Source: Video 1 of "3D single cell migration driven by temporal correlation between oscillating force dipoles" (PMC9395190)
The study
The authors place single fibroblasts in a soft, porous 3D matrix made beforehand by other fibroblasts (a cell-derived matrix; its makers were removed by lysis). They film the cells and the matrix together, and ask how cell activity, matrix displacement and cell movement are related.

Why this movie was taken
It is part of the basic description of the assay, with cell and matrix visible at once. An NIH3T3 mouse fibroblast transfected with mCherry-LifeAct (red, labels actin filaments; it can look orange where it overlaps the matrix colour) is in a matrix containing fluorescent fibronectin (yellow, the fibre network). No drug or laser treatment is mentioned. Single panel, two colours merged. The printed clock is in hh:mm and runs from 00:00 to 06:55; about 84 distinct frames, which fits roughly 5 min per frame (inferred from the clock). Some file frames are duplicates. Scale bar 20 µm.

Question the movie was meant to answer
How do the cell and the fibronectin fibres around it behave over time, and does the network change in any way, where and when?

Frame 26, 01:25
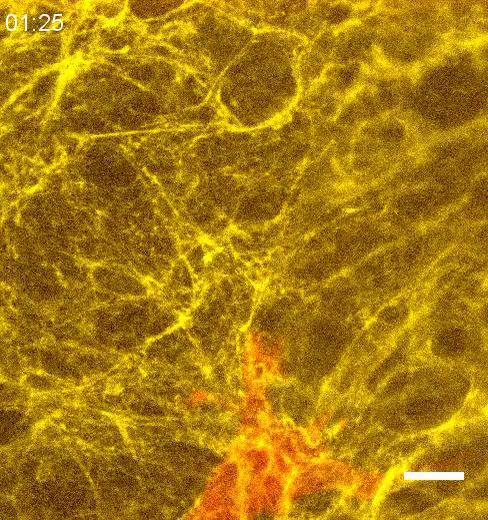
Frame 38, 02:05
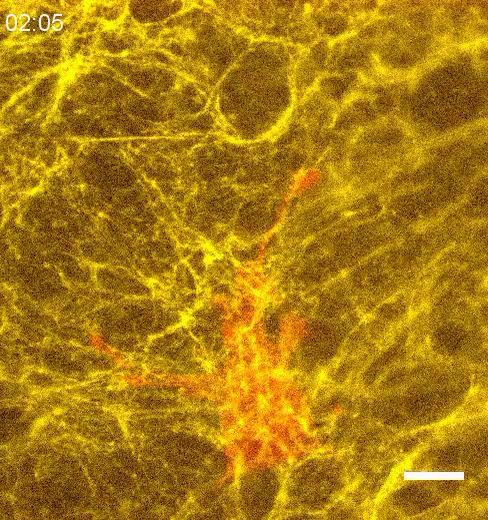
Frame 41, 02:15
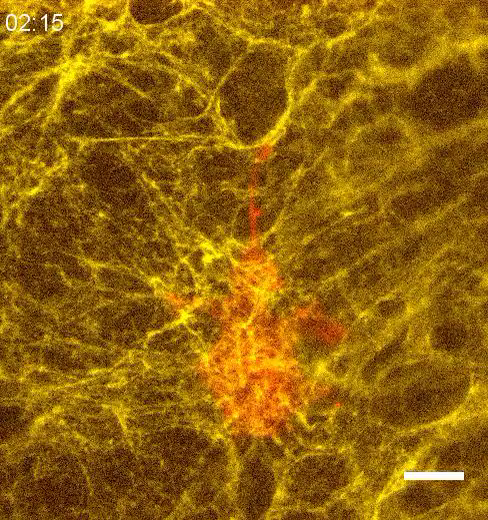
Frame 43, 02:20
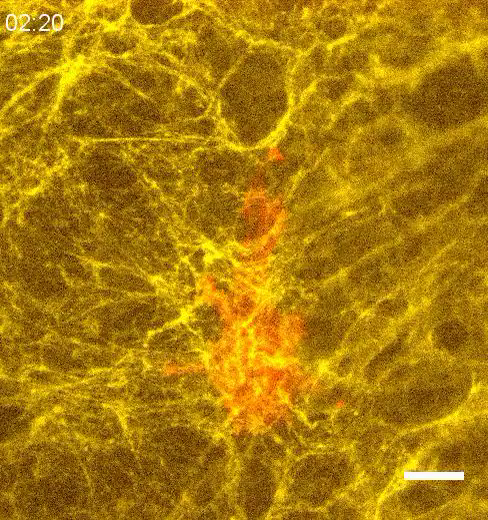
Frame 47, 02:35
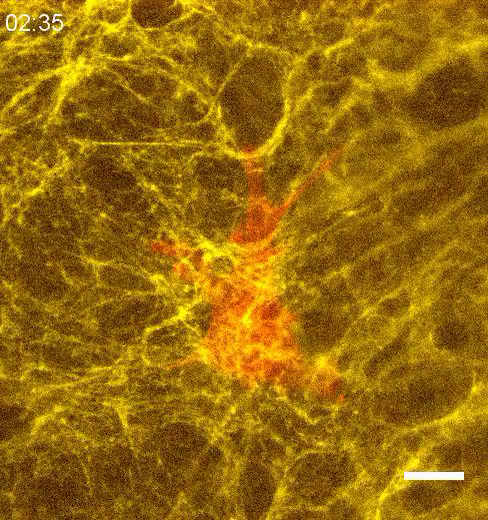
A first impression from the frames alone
Contraction zone with pulls at both ends travels with the cell, and the same landmarks reverse direction as it passes. Seen: between 01:25 and 02:35 fibres ahead come back toward the cell while fibres beside and behind go forward. The nodes peak near 02:05 and are back near their starting positions by 02:55. The ring's lower edge peaks at about 10 µm at 02:45 and is back near its start by about 04:10. Opposite movements at the two ends cannot be rigid sample drift. Inference: the cell acts as a contractile dipole that moves with it, and each region is loaded and then unloaded in turn. What matters for net motion may be the timing between the front and rear pulls, because a dipole whose two ends always pulled and released together would only strain the matrix back and forth.

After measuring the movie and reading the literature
Crawling cell pulls its surroundings from both ends
In one filmed fibroblast crawling through a soft fibre mesh, fibres in front were dragged backwards and fibres behind forwards, so most spots along its path were pulled one way, then the other, and then partly or mostly sprang back as the cell passed.

Two parts of the first reader's interpretation are not supported here. The timing between front and rear pulls could not be tied to motion: their cross-correlation is no better than surrogates (p = 0.37), and 5-minute frames cannot resolve the roughly 8-minute matrix cycles the paper reports. And the pull does not follow the cell step by step: once the shared forward trend is removed, the sign boundary and the cell centroid are uncorrelated (r -0.18 to -0.03, 26 frames). The high raw correlation (0.98) shows only that both advance together over the passage.

The observation itself stands, for one cell. Fibronectin was tracked over 84 distinct frames, with about 0.1 µm error in a synthetic test. Outside the dilated cell mask, fibres ahead were displaced backwards and fibres behind forwards by more than 1 µm in 18, 19 and 20 of 20 usable frames, with no drift correction and with two different references. Rigid drift cannot do this.

Landmarks also reverse. Under all three references, 56 of 78 grid points on the cell's path went back and then forward by more than 1 µm; after correction only 3-6 of 65 off-path points did. Uncorrected, 33 of 65 off-path points did, so correction matters. Six of eight named landmarks overshoot their start by 2-9 µm after the cell passes; the two ring landmarks mostly just relax. 'Back near start by 02:55' is thus a crossing during a second pull, and the ring, pulled 11-13 µm, is not home by 04:10.

The simplest reading is a contractile cell pulling at both ends while moving through a mostly elastic mesh. The displacements are seen; active contraction at both ends and its myosin origin are inferred. Elsewhere, Video 5 shows two-ended inward pull in 55 of 82 sampled frames and the opposite in none. Video 8 shows intermittent convergence, Video 7 was not measurable, and the blebbistatin comparison is inconclusive.

The source paper already has this. Fig 1a uses the same movie with Back, Center and Front close-ups; Fig 1-supp 2 marks fibre displacement at the same three positions in another cell; Fig 2 shows patterns moving with the cell and a front/back lag, and the lag is the paper's headline claim. Opposite front and rear fibre motion (PMC9098560) and stretch with recoil in NIH3T3 (PMC6414652) are also in print. What is left is a single-landmark description in one cell, with an end offset that depends on drift correction and sits against the paper's unchanged 24 h overlap.

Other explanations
(a) Rigid drift: excluded for the two-ended pull (18/20, 19/20, 20/20 frames). Drift does create false reversals in raw data (33/65 off-path points), but only 3-6/65 remain after correction against 56-63/78 on the path. (b) Cell signal misleading the tracker: unlikely, since the result holds outside the dilated mask and template tracking agrees at four landmarks. 0.03. (c) Focus or z motion in a single plane: cannot be excluded locally, but does not predict a convergent field. 0.03. (d) Front pull with passive recoil behind: disfavoured for 6 of 8 landmarks, which overshoot zero by 2-9 µm and then partly return; it would suffice for the 2 ring landmarks. Elastic coupling within the mesh could carry part of the forward pull. 0.05. (e) Phase-lagged oscillating dipoles, as in the paper: compatible but unresolved; a steady dipole that travels gives the same reversal, so reversal is no evidence for a lag.

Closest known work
PMC9395190 (source, opened): nearest. Same movie, same two-ended contraction moving with the cell, same timing hypothesis; it analyses deformation rate. Left as new: only the cumulative single-landmark description (back, then forward past zero, then partial return), in one cell. PMC9098560 (opened, passages): bladder cancer cells in 3D collagen; fibres move in opposite directions at leading and rear edges, with rear relaxation, at 10 min steps; different cells and matrix, and the passages read do not follow one landmark through a passage. PMC6414652 (opened, passages): NIH3T3 in synthetic fibre matrices stretch the matrix, with sudden recoil on rear detachment; here unloading takes tens of minutes. PMC6478854 (abstract only): fibroblast deformation fields in collagen and macrophage attraction.

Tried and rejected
Frame-by-frame coupling of the sign boundary to the centroid: no correlation after detrending. Front/rear lag: best 0.42 at 10 min, p = 0.37. First cell mask (colour ratio) failed and was replaced by red excess over a per-frame fit; unreliable near 235-245 min, outside the counted windows. Video 7 rejected for an unstable reference. Divergence minimum at 170 min lies at the image edge and was not used. Bottom H not used (match 0.12). Lasting offset not claimed as plasticity. Not run: force inference, other cells with fluorescent fibronectin and full passage, matched myosin inhibition.

